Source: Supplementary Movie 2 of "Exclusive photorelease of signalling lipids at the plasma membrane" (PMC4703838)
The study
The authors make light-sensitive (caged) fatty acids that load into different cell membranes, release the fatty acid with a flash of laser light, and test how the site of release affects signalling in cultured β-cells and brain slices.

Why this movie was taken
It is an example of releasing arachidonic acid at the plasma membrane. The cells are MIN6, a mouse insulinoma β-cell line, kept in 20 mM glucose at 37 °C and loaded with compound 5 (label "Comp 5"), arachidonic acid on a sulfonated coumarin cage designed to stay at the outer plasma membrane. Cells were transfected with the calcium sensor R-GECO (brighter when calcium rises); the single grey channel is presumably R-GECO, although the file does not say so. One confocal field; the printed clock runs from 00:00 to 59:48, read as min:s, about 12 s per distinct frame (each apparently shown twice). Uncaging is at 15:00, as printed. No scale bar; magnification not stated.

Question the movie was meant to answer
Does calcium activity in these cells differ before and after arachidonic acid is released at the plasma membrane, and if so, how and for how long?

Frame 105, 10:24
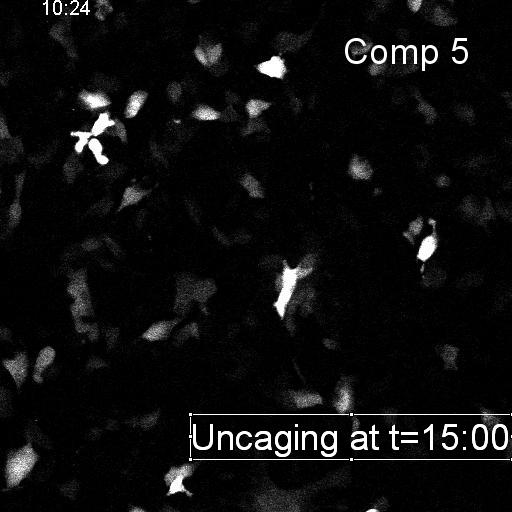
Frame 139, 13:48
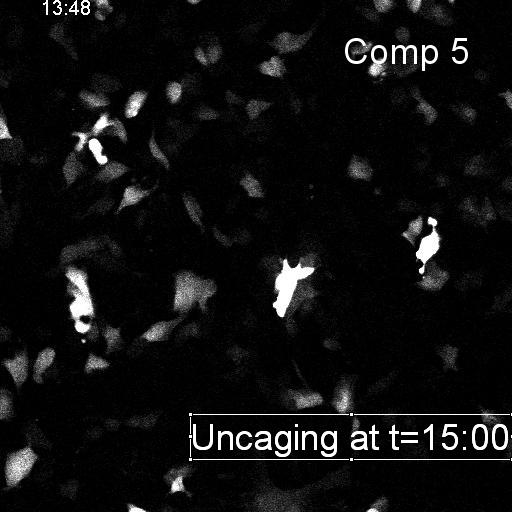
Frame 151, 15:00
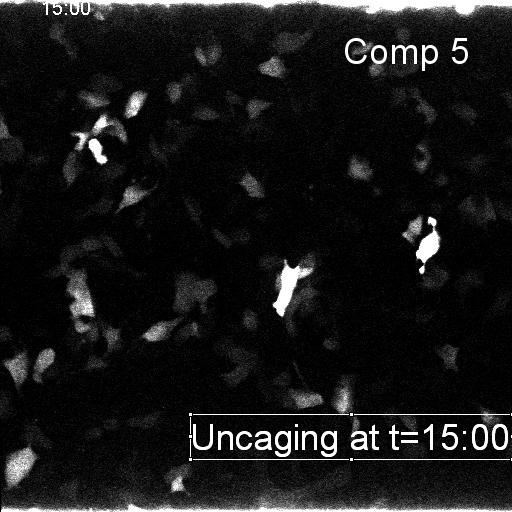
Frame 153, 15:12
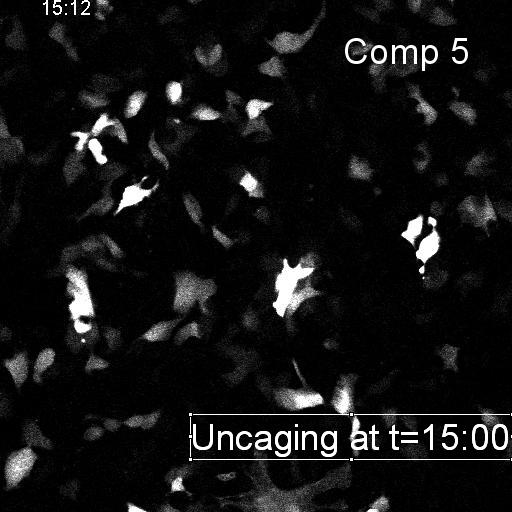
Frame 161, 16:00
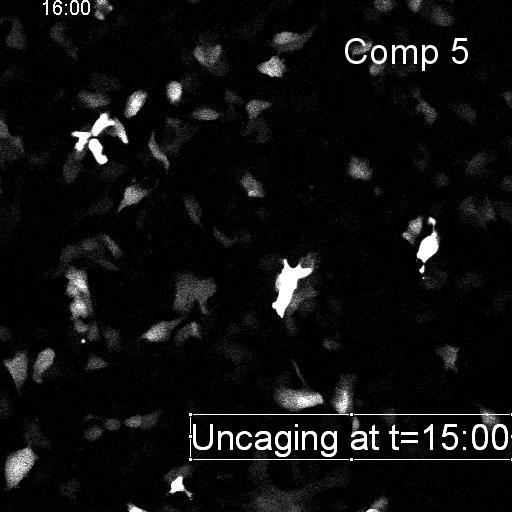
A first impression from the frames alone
The response to release and the readiness to oscillate on glucose appear separable between cells. Seen: the triangular cell, one of the most active oscillators, is low at 15:00, 15:12 and 15:18 while most of the field rises, and is saturated by 17:00. The isolated cell also stays dim after the flash, although it reaches saturation at other times (00:00, 46:00, 52:54), so it carries enough sensor to report a rise. The pointed cell holds a steady middle level in every baseline panel shown and saturates by 15:06. Established: GPR40 can release ER calcium through IP3, whereas glucose acts through K-ATP and voltage-gated channels. Inference: cells may differ in GPR40, store filling or cage loading independently of glucose excitability. A non-specific light or sensor effect should not spare cells like these, which makes this a useful internal control.

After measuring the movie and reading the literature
Busy cells not clearly likelier to answer release
When arachidonic acid was released at the surface of insulin-secreting cells, 41 of 72 measured cell areas showed an immediate calcium rise, and the time a cell had spent active beforehand did not predict this, but the size of its earlier calcium swings weakly did, so the two kinds of readiness were not shown to be separate.

The needed tests of cause (cage loading per cell, receptor staining, an inhibitor, a second flash) cannot be run on this movie, and one available test came out against the idea. So, first: separability is not shown.

MIN6 cells on high glucose fire irregular calcium bouts. The first reader saw release of arachidonic acid skip a lively cell and ignite a quiet one. The pixels support most of this. The triangular cell, the most active of 72 segments, stays in its trough for over 40 s after the flash and climbs from about 15:50. The isolated cell rises by about 10 counts at most, a change seen in 5.6% of quiet windows, and ranks only 31 of 72 for activity. The pointed cell jumps from 66 to 191 by 15:06 and stays high for about half a minute, after a small bump at 13:00.

Across the field, 41 of 72 segments rose by more than a fifth of their range, against at most 17 in baseline pseudo-flashes. Among segments that were low at the flash, 18 of 28 more active and 18 of 28 less active ones responded. Joining segments that may be one cell gives 14 of 22 and 15 of 26. Time spent active therefore did not predict response. But in the same 56 low segments, the size of earlier calcium swings did, weakly (rho 0.30, 0.37 and 0.37 for three measures). These are uncorrected, and shared sensor scaling may inflate them, yet they speak against independence. So do the paper's GPR40 blockers, which silence baseline oscillations as well.

Sparing is seen; its cause is untested. Neighbours resemble each other, which fits local loading or light, local coupling, or cells split in two. A cell already high rises less. Sensor photoactivation decays in under a second (PMC3586699), too fast for this response. Spared cells argue against a uniform sensor artefact only; the stronger controls are the internal-release movie, where 13 of 49 rose, within its null, and the paper's caged butyrate.

The paper already reports diverse patterns, about 35% of cells without discernible change, and silent cells that start. I found no plot of acute response against prior activity in Figs 3, 4 or Supplementary Figs 8-16. What is new is only that small comparison in one field. I rate it a modest descriptive note, worth repeating with cage fluorescence imaged first and a second flash.

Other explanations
Probabilities are for a main contributor to the differences between cells and may overlap.
1. Uneven cage loading or light dose (0.35, untested). For: nearest-neighbour rho 0.47, p<0.001; pairs within 30 px 0.37, p=0.027, weak beyond (0.10-0.15). Split cells or local coupling could also give this. Supplementary Fig. 11a shows membrane staining by compound 5 in MIN6 cells, without per-cell values; Movie 1 is a separate HeLa experiment. Against: no x or y trend (rho -0.04, -0.06).
2. Phase or refractoriness (0.3). For: level at flash vs fold rho -0.40, p=0.001; triangular cell in a 2.9 min trough, its longest up to then. Against: time since last high level rho 0.05; recent slope rho -0.17, p=0.16 for normalised rise.
3. Cell-intrinsic receptor or store differences (0.3, untested). Fig. 4 implicates GPR40 for the population, not per cell. The amplitude correlation would fit shared calcium machinery.
4. Sensor range: resting level vs normalised rise rho 0.13, p=0.26. Shared sensor scaling may inflate the amplitude correlations.
5. R-GECO photoactivation (<0.05 as whole cause). PMC3586699 gives decay half-lives of 0.56-0.94 s; the mean responder rise is still 0.48 of range at 15:30. Spared segments argue against a uniform sensor artefact, not against light effects that differ between cells.
6. Chance at the flash: rejected (41/72 against a null maximum of 17/72).

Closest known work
Nearest: PMC4703838 (source, opened). Same experiment and the same heterogeneity, including silent cells that start and cells with no change. Left as new: only the comparison, within one field, of acute response with prior activity (18/28 vs 18/28 by time active; weak positive by amplitude).
PMC5848828 (opened, passages): light-controlled GPR40 agonist; R-GECO in HeLa with and without GPR40, islet oscillations. No prior-activity comparison in the passages seen.
PMC3614997 (opened, passages): linoleic acid raises calcium in rat beta cells at 3 mM glucose, so a fatty acid rise does not require stimulating glucose. Group means in the passages seen.
PMC3586699 (opened, passages): R-GECO1 photoactivation and decay.
Not opened, openings only: PMC6820554, PMC4867641, GPR40 mechanism; PMC2679208, sorted beta-cell subpopulations compared across secretagogues.

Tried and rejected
Duplicate frames: none. Flash haze: background 2.2 to 4.1 in one frame, about 3 after. Saturation: heavily saturated segments excluded; triangular and isolated cells were unsaturated at the flash. Split cells: joining neighbours (62) or thinning (54) leaves the time-active result unchanged. Edge segments removed: 17/24 vs 17/24. Field position, resting level, slope and time since last bout: no significant link with normalised rise. Delayed response: 2 of 25 non-responders (8%) rose at 36-120 s, below the baseline pseudo-flash mean of 14.4%.
WITHDRAWN from my first draft: "every non-responder was active later". Traces were scaled to their own whole-movie range, so that is nearly true by construction. The larger later duty gain in non-responders (+0.25 vs +0.12) has the same weakness and no untreated control.
Measurements against my reading: amplitude, CV and bout size; duty after 17 min vs fold rho -0.26, p=0.030.
Limits: one field, display-scaled movie, many tests without correction.
Cannot be run here: cage loading per cell, receptor stain, second flash, inhibitor.

